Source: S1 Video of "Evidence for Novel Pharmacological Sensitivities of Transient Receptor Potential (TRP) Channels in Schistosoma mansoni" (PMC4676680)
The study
The authors expose S. mansoni worms to compounds that act on mammalian TRP ion channels, such as capsaicin (a TRPV1 activator), measure motility, and use RNA interference to test which worm TRP channels matter. Adult worms were perfused from infected mice 6-7 weeks after infection and kept in culture medium. Most motility tests used single worms, one per well.

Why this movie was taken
Inside the host, adult schistosomes live as male-female pairs, so the authors also looked at a pair. One adult male and one adult female are filmed after exposure to 100 µM capsaicin. No RNAi is mentioned for them. Single greyscale view, no fluorescent marker; brightness does not report any molecule. Imaged at 2 frames per second over a stated 165 s; playback is 30 frames per second, 15x real time. The file has 359 frames, slightly more than 165 s would give. The delay between adding capsaicin and the first frame is not stated. No scale given.

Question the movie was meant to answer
How do a paired male and female behave, individually and relative to each other, in capsaicin?

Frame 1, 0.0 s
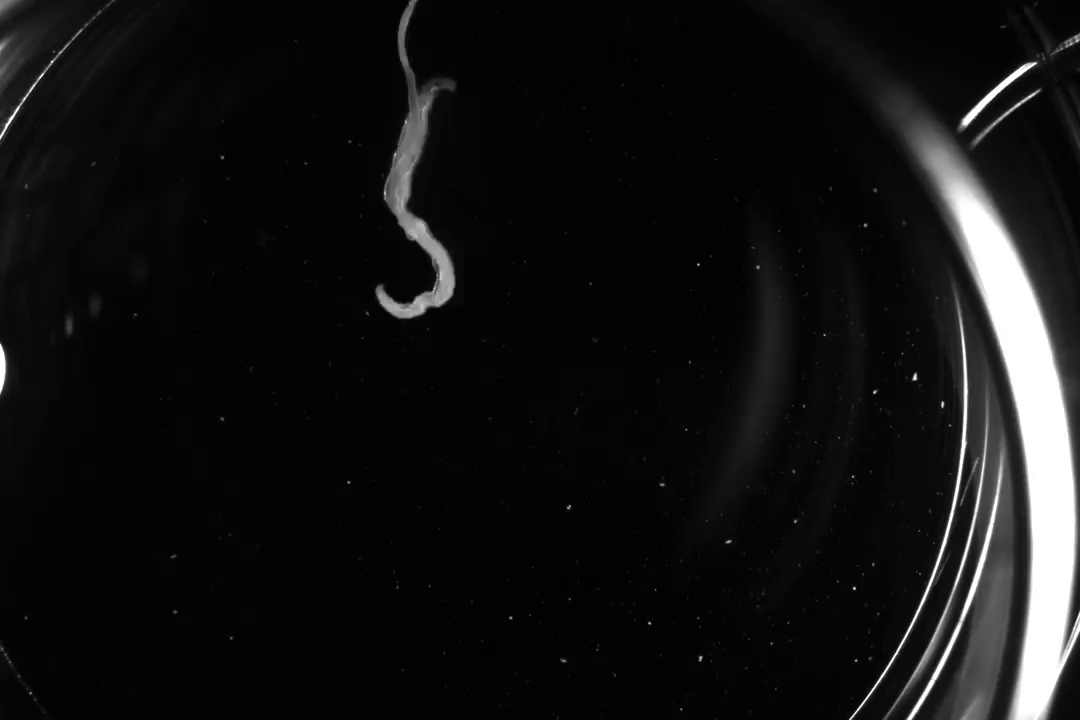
This is a mated pair of adult blood flukes. The stouter male normally folds his flattened body into a ventral groove, the gynecophoral canal, and uses his body-wall muscle and suckers to hold the thread-like female while anchoring to the vein wall. Circular, longitudinal and diagonal muscle fibres under nervous control bend, shorten and lengthen each worm. Living in the canal also sustains the female's sexual maturity and egg production.

Capsaicin opens TRPV1 in mammalian sensory neurons, but no TRPV genes have been found in schistosomes, so any response must come through another target, with other worm TRP channels the candidates. The movie probes whether the drug changes each worm's muscle activity, and whether the male can still hold his partner.

The pair is still in contact. The thick, S-curved body is most likely the male. The slender strand running alongside his upper body and out of view is most likely the female, partly outside the canal. Her hidden length prevents judging how much of her he still holds. The male's bends show uneven muscle shortening along his body, but one frame cannot separate normal posture from drug-induced contraction. Capsaicin is already present, so there is no untreated baseline, and partial exit could predate the drug.

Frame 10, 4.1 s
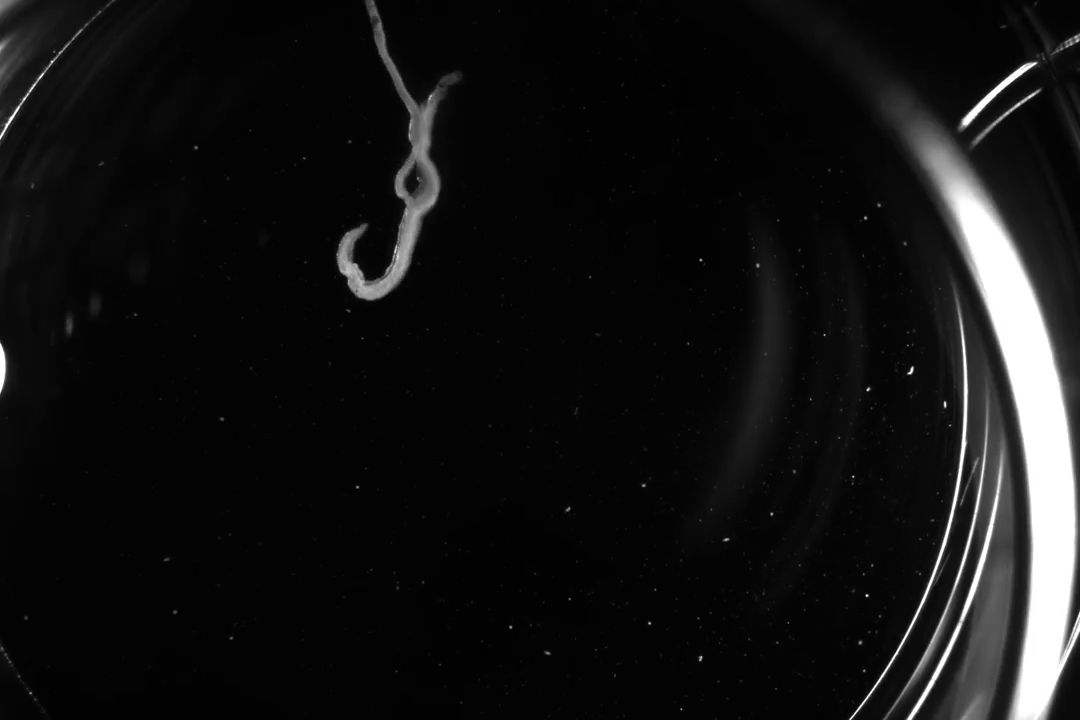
The pair is coming apart in one stretch of the body while still joined on either side of it. Within the first second or so, a loop of the female, judging by its thinness, bows out of the male's mid-body. It narrows, then a rounder gap opens as the male bends away on the opposite side. The canal is therefore not gripping her evenly: its folds have probably opened locally, or she is buckling because the two worms shorten by different amounts. Contact above and below the loop shows that he still holds, or is entangled with, part of her.

The male's body wall is plainly not paralysed. His S-shape becomes a J over about 2 s as the middle bend straightens and the hooked end curls up, so longitudinal muscle must be relaxing on one side and shortening on the other. The female's free strand also swings, though he may be pulling it. Without a baseline, none of this can be assigned to capsaicin.

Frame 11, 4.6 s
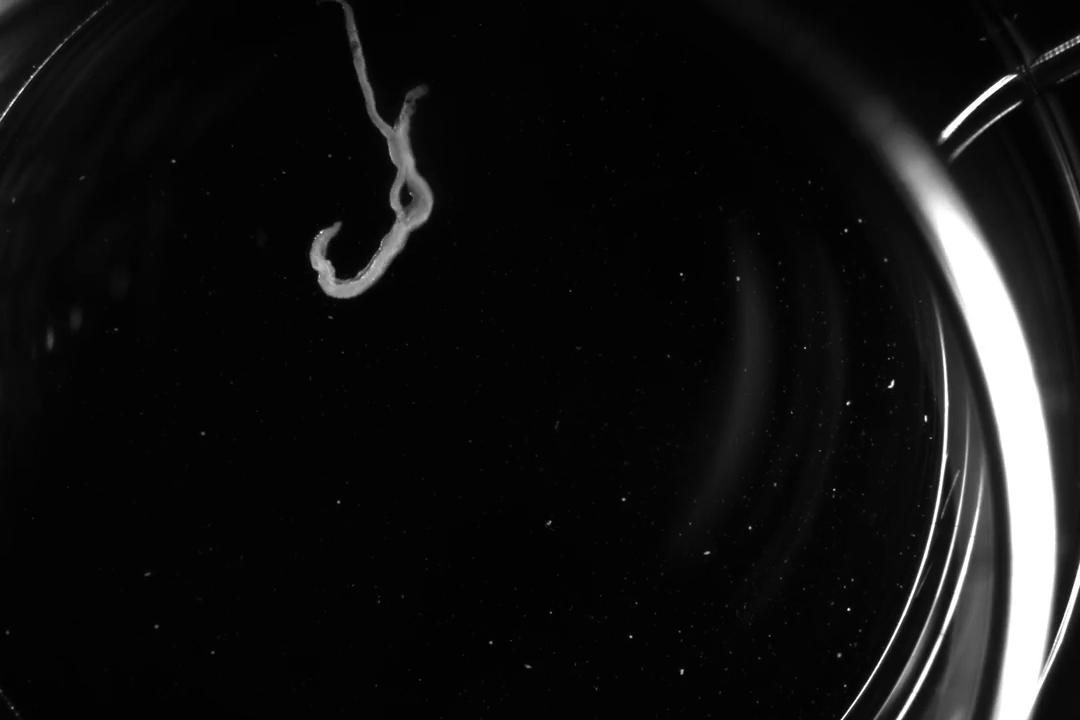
The male is flexing again at mid-body, near the female's loop, while his hooked end keeps nearly the same curl. The whole dish shifted between these frames, carrying the pair with it, so only changes relative to the dish count as behaviour. On that basis, the hooked end rises slightly and the stretch between it and the loop tilts more obliquely, probably because longitudinal muscle is shortening on one side of the mid-body. A shift in just half a second fits active muscle, although the female's pull could contribute.

The gap between the worms narrows but stays open, with contact persisting on both sides. Her loop has therefore neither slipped back into the canal nor peeled further away; the bend has probably just pressed the two bodies closer. More of her free strand is visible mainly because the field moved, so this is not evidence that she is leaving him, nor of a capsaicin effect.

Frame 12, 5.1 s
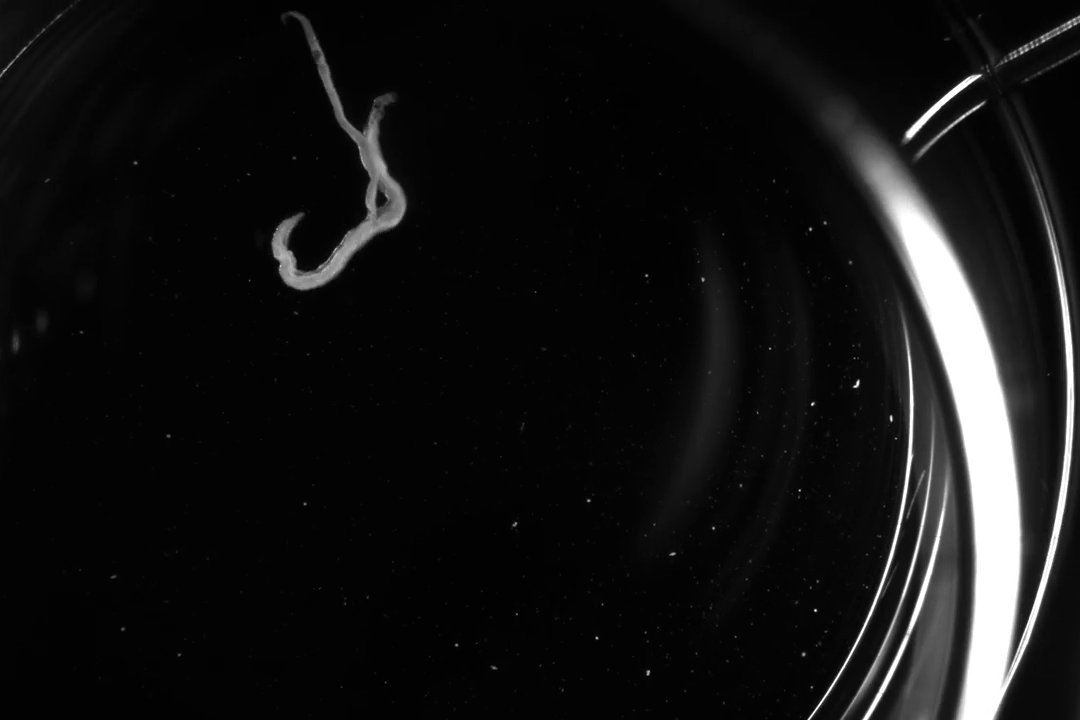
The pair is drawing together lengthwise as the male bends more sharply beside the female's loop. Once the continuing drift of the dish is discounted, his hooked end has moved toward the loop while the opposite end of the joined region has moved back toward it. The hook itself keeps its curl. Longitudinal muscle on the inner side of the mid-body bend is therefore probably still shortening, continuing the flex of the previous half second, rather than the whole body wall contracting.

The gap beside the loop loses about a third of its area but both junctions persist, which fits the bend pressing the worms together better than the canal re-gripping her.

The female's free end, curved at its tip, now comes into view. The dish barely moved in that direction, so her strand was pulled in with the male or shortened slightly itself. The exposed strand is somewhat less than half his visible length, but whether it is her head or tail is unclear.

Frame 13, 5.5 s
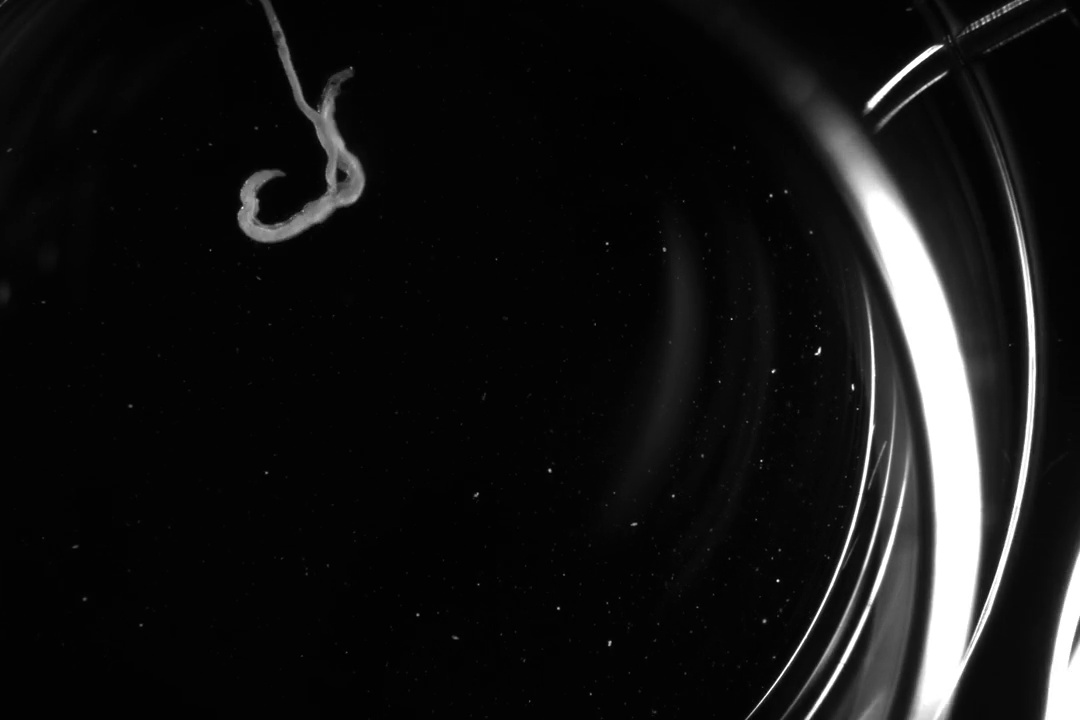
The male is now curling his free end more tightly, so the bending that was centred beside the female's loop involves the hook too. Discounting the dish's drift, his tip swings inward and the hook changes from an open J toward a C. The stretch leading to the loop swings toward a flatter angle, sharpening the mid-body bend as well. Longitudinal muscle on the concave side is probably shortening in both places, with the opposite side lengthening. Such a quick change of curvature, at an end with no visible female attached, is hard to explain by her pull and favours the male's own muscle.

The female's loop persists, with a similar gap and contact on both sides, so his curling neither frees her nor visibly draws her back into the canal. Her exposed strand hardly changes shape, and its tip is out of view only because the dish moved. Both worms therefore remain linked, with the male clearly the more active here; capsaicin's contribution is still unresolved.

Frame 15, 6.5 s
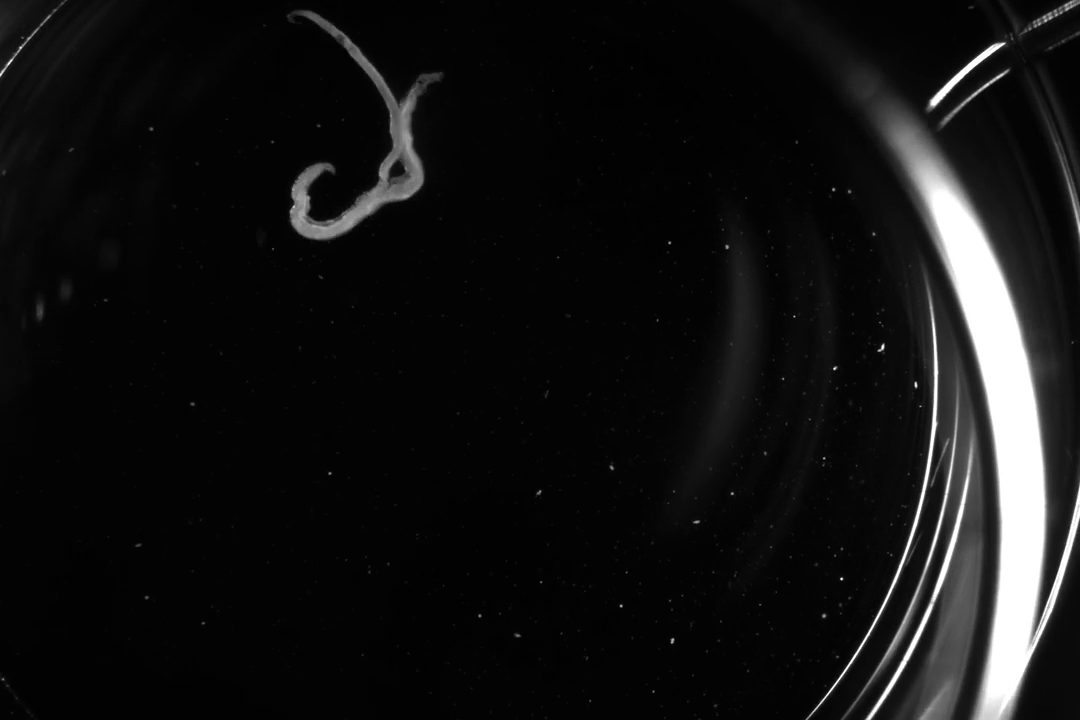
The female is now moving on her own account. Within half a second, her exposed strand swings toward the male's hook and bends from nearly straight into an arc, then partly swings back. Meanwhile the male's short end beside it swings the opposite way, so the fork between them opens wide. Rotation of the whole pair cannot move these ends in opposite directions, so longitudinal muscle along one side of her body is probably shortening, though his flexing may move the base of her strand.

The male's hook lifts toward her strand during the same half second, then drops back to about its former level. His mid-body muscle therefore flexes and relaxes within about a second rather than staying locked in contraction.

The gap beside her loop nearly doubles in area, mostly as he unbends, which supports the idea that his bend had been pressing the two bodies together. Both junctions stay intact, so neither worm's movement has separated them or drawn her back into the canal. Without an untreated baseline, capsaicin's share is still unknown.

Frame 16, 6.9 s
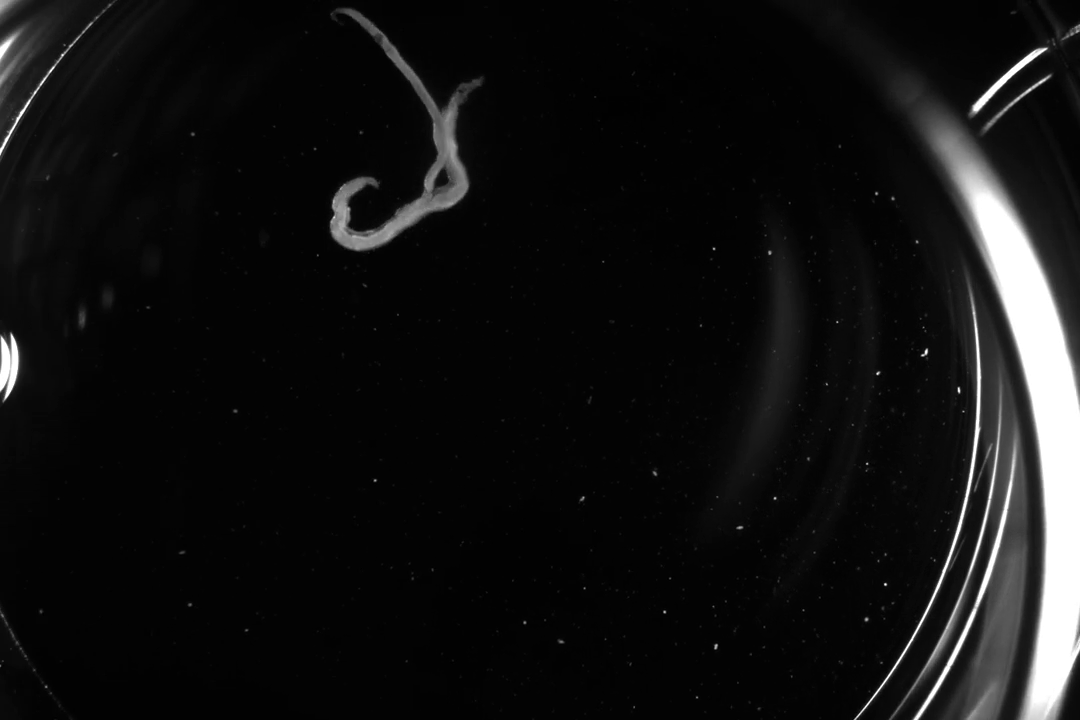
The pair is easing out of its last flex, with only a small change in posture. Nearly all of the apparent travel is the dish sliding and carrying both worms with it. Relative to the dish, the male's hook sinks by roughly half a body width while its curl stays about the same, and the female's free tip moves slightly the other way as her arc straightens a little. The pair therefore lengthens slightly. The likeliest cause is longitudinal muscle relaxing on the inner side of his mid-body bend and along the curved side of her strand, continuing the swing back seen in the previous half second.

The male's short end beside her strand barely moves, so the fork stays open. Her loop also remains, perhaps slightly narrower, with contact on both sides, so she has neither re-entered the canal nor come free. Relaxation after flexing argues against a fixed, rigid contraction at this moment, but does not show whether capsaicin alters the strength or rhythm of movement.

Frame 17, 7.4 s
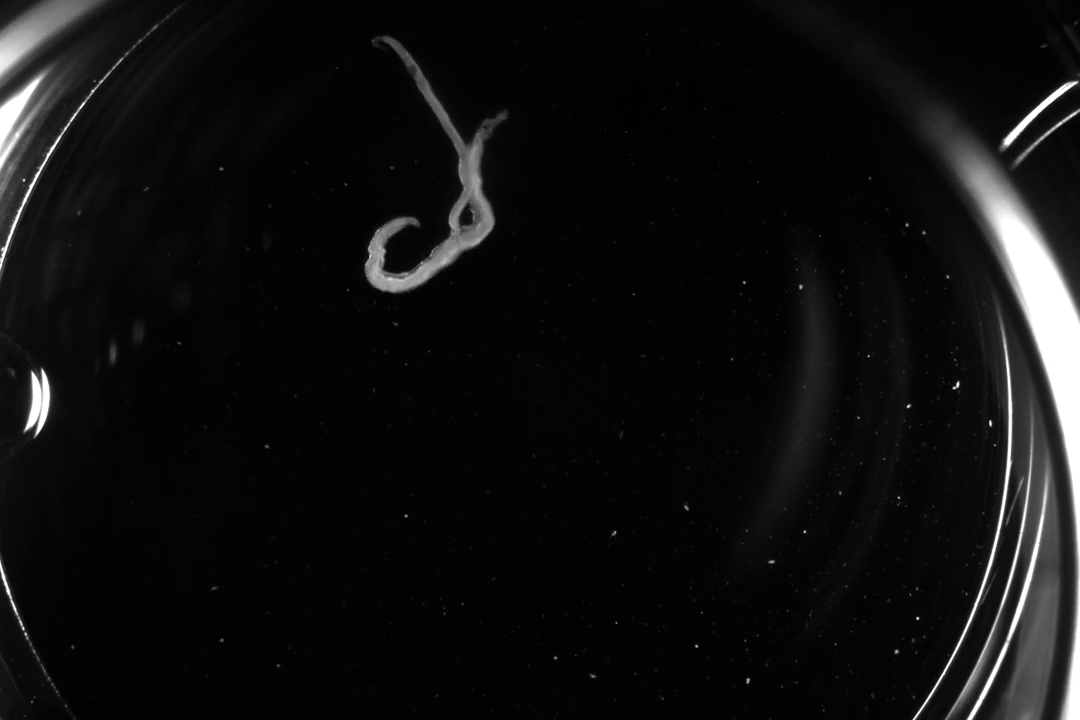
The pair is still unwinding from its earlier flex. Once the dish's large slide is discounted, the male's hook sinks by about another half body width with nearly the same curl. The stretch joining it to the mid-body swings to a steeper angle, so the bend beside the female's loop opens slightly. Longitudinal muscle on the inner side of that bend is probably still relaxing, with the body wall springing back, although muscle on the opposite side could be pulling it straight.

The female's exposed strand swings away from the hook side as his short end shifts slightly toward it, so the fork between them narrows a little. These opposite motions rule out simple whole-pair rotation, but her swing could be her own muscle or a shift at its base as he unbends.

Her loop stays open with contact on both sides, so this relaxation neither frees her nor draws her back into the canal.

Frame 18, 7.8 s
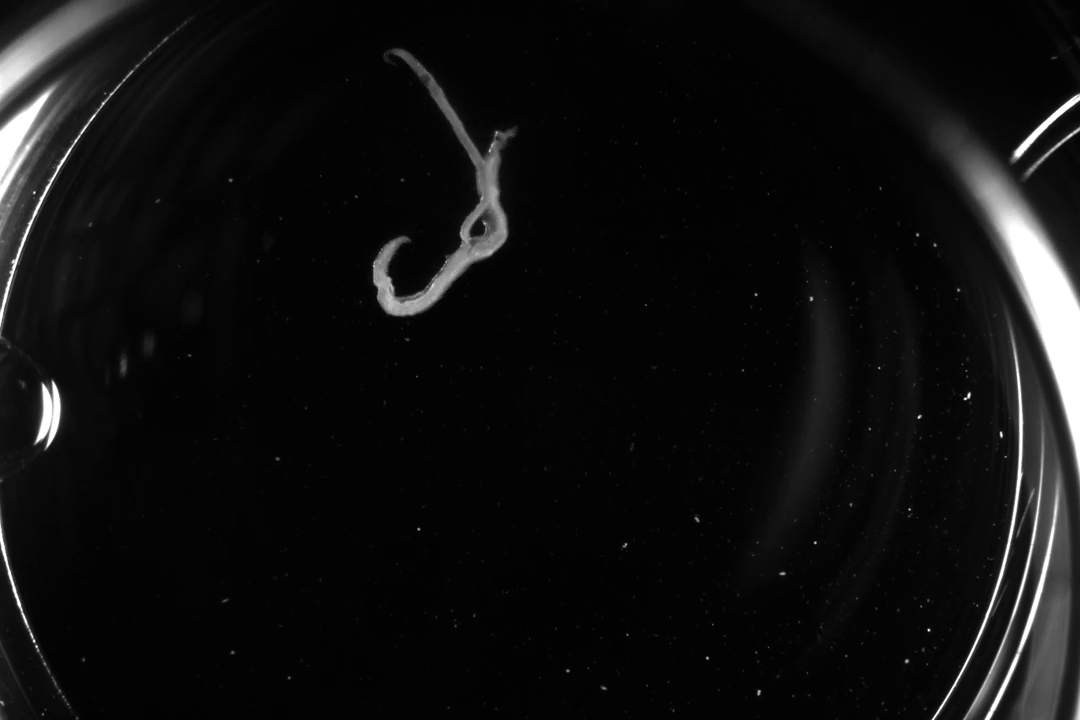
The male is uncurling his hooked end as the pair continues to unwind. Relative to the dish, the hook's tip swings outward and its lower curve drops by about half a body width, so the C opens back toward a J. Nearly the same curl held over the previous second, so relaxation has probably now spread from mid-body into the hook: longitudinal muscle on the concave side lets go, or the opposite side shortens.

The female's loop hardly responds. The gap beside it keeps about the same size, with contact on both sides, and her strand's tip barely moves. The unbending is therefore mostly in the male's rear, beyond the loop, and the canal is neither re-gripping her nor releasing more of her here.

The male's short end draws in slightly, and its tip now looks forked. The two prongs could be his oral and ventral suckers, which would make this his head, unattached to anything, but the detail is too small to be sure.

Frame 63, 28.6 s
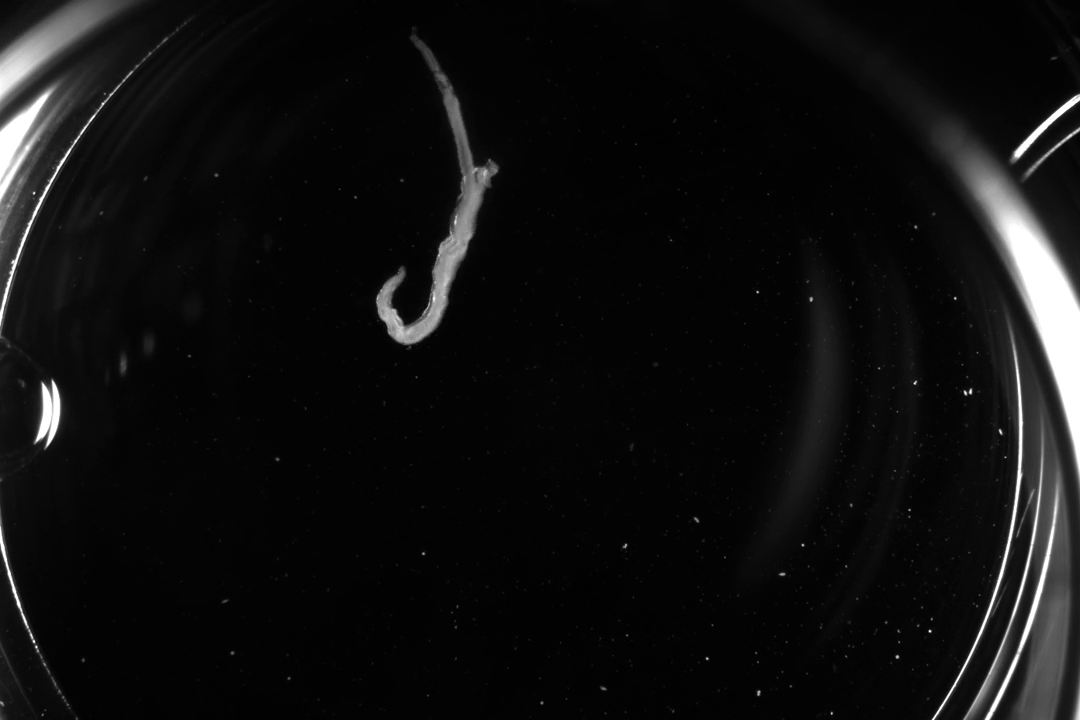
The male has probably taken the female's mid-body back into his canal, but not in one smooth closure. Until about 17.5 s the gap persists, with his side bowed out from her straighter strand. It narrows to a slit around 18.4 s as he straightens, then her loop bows out again on the other side at 19.8-20.7 s. The gap is last clear as he folds sharply at mid-body at 21.7 s, and it cannot be seen at 23.1 s or afterwards, even as he unfolds. Since the joined region is nearly straight at 28.6 s, bending alone does not explain the closure. More likely his canal folds closed around her, although her sliding to take up slack, or one worm hiding the gap, could contribute.

Her exposed strand ends somewhat longer, with the part beyond her dark patch drawn out finer, so she is stretching a little and is not being drawn in wholesale.

His hook tightens and loosens without uncurling. His body wall is therefore neither paralysed nor locked. His short end repeatedly extends and folds beside the female's exit, strengthening its identification as his head. Capsaicin has not prevented re-embracing here, but its effect on grip or rhythm remains untested.

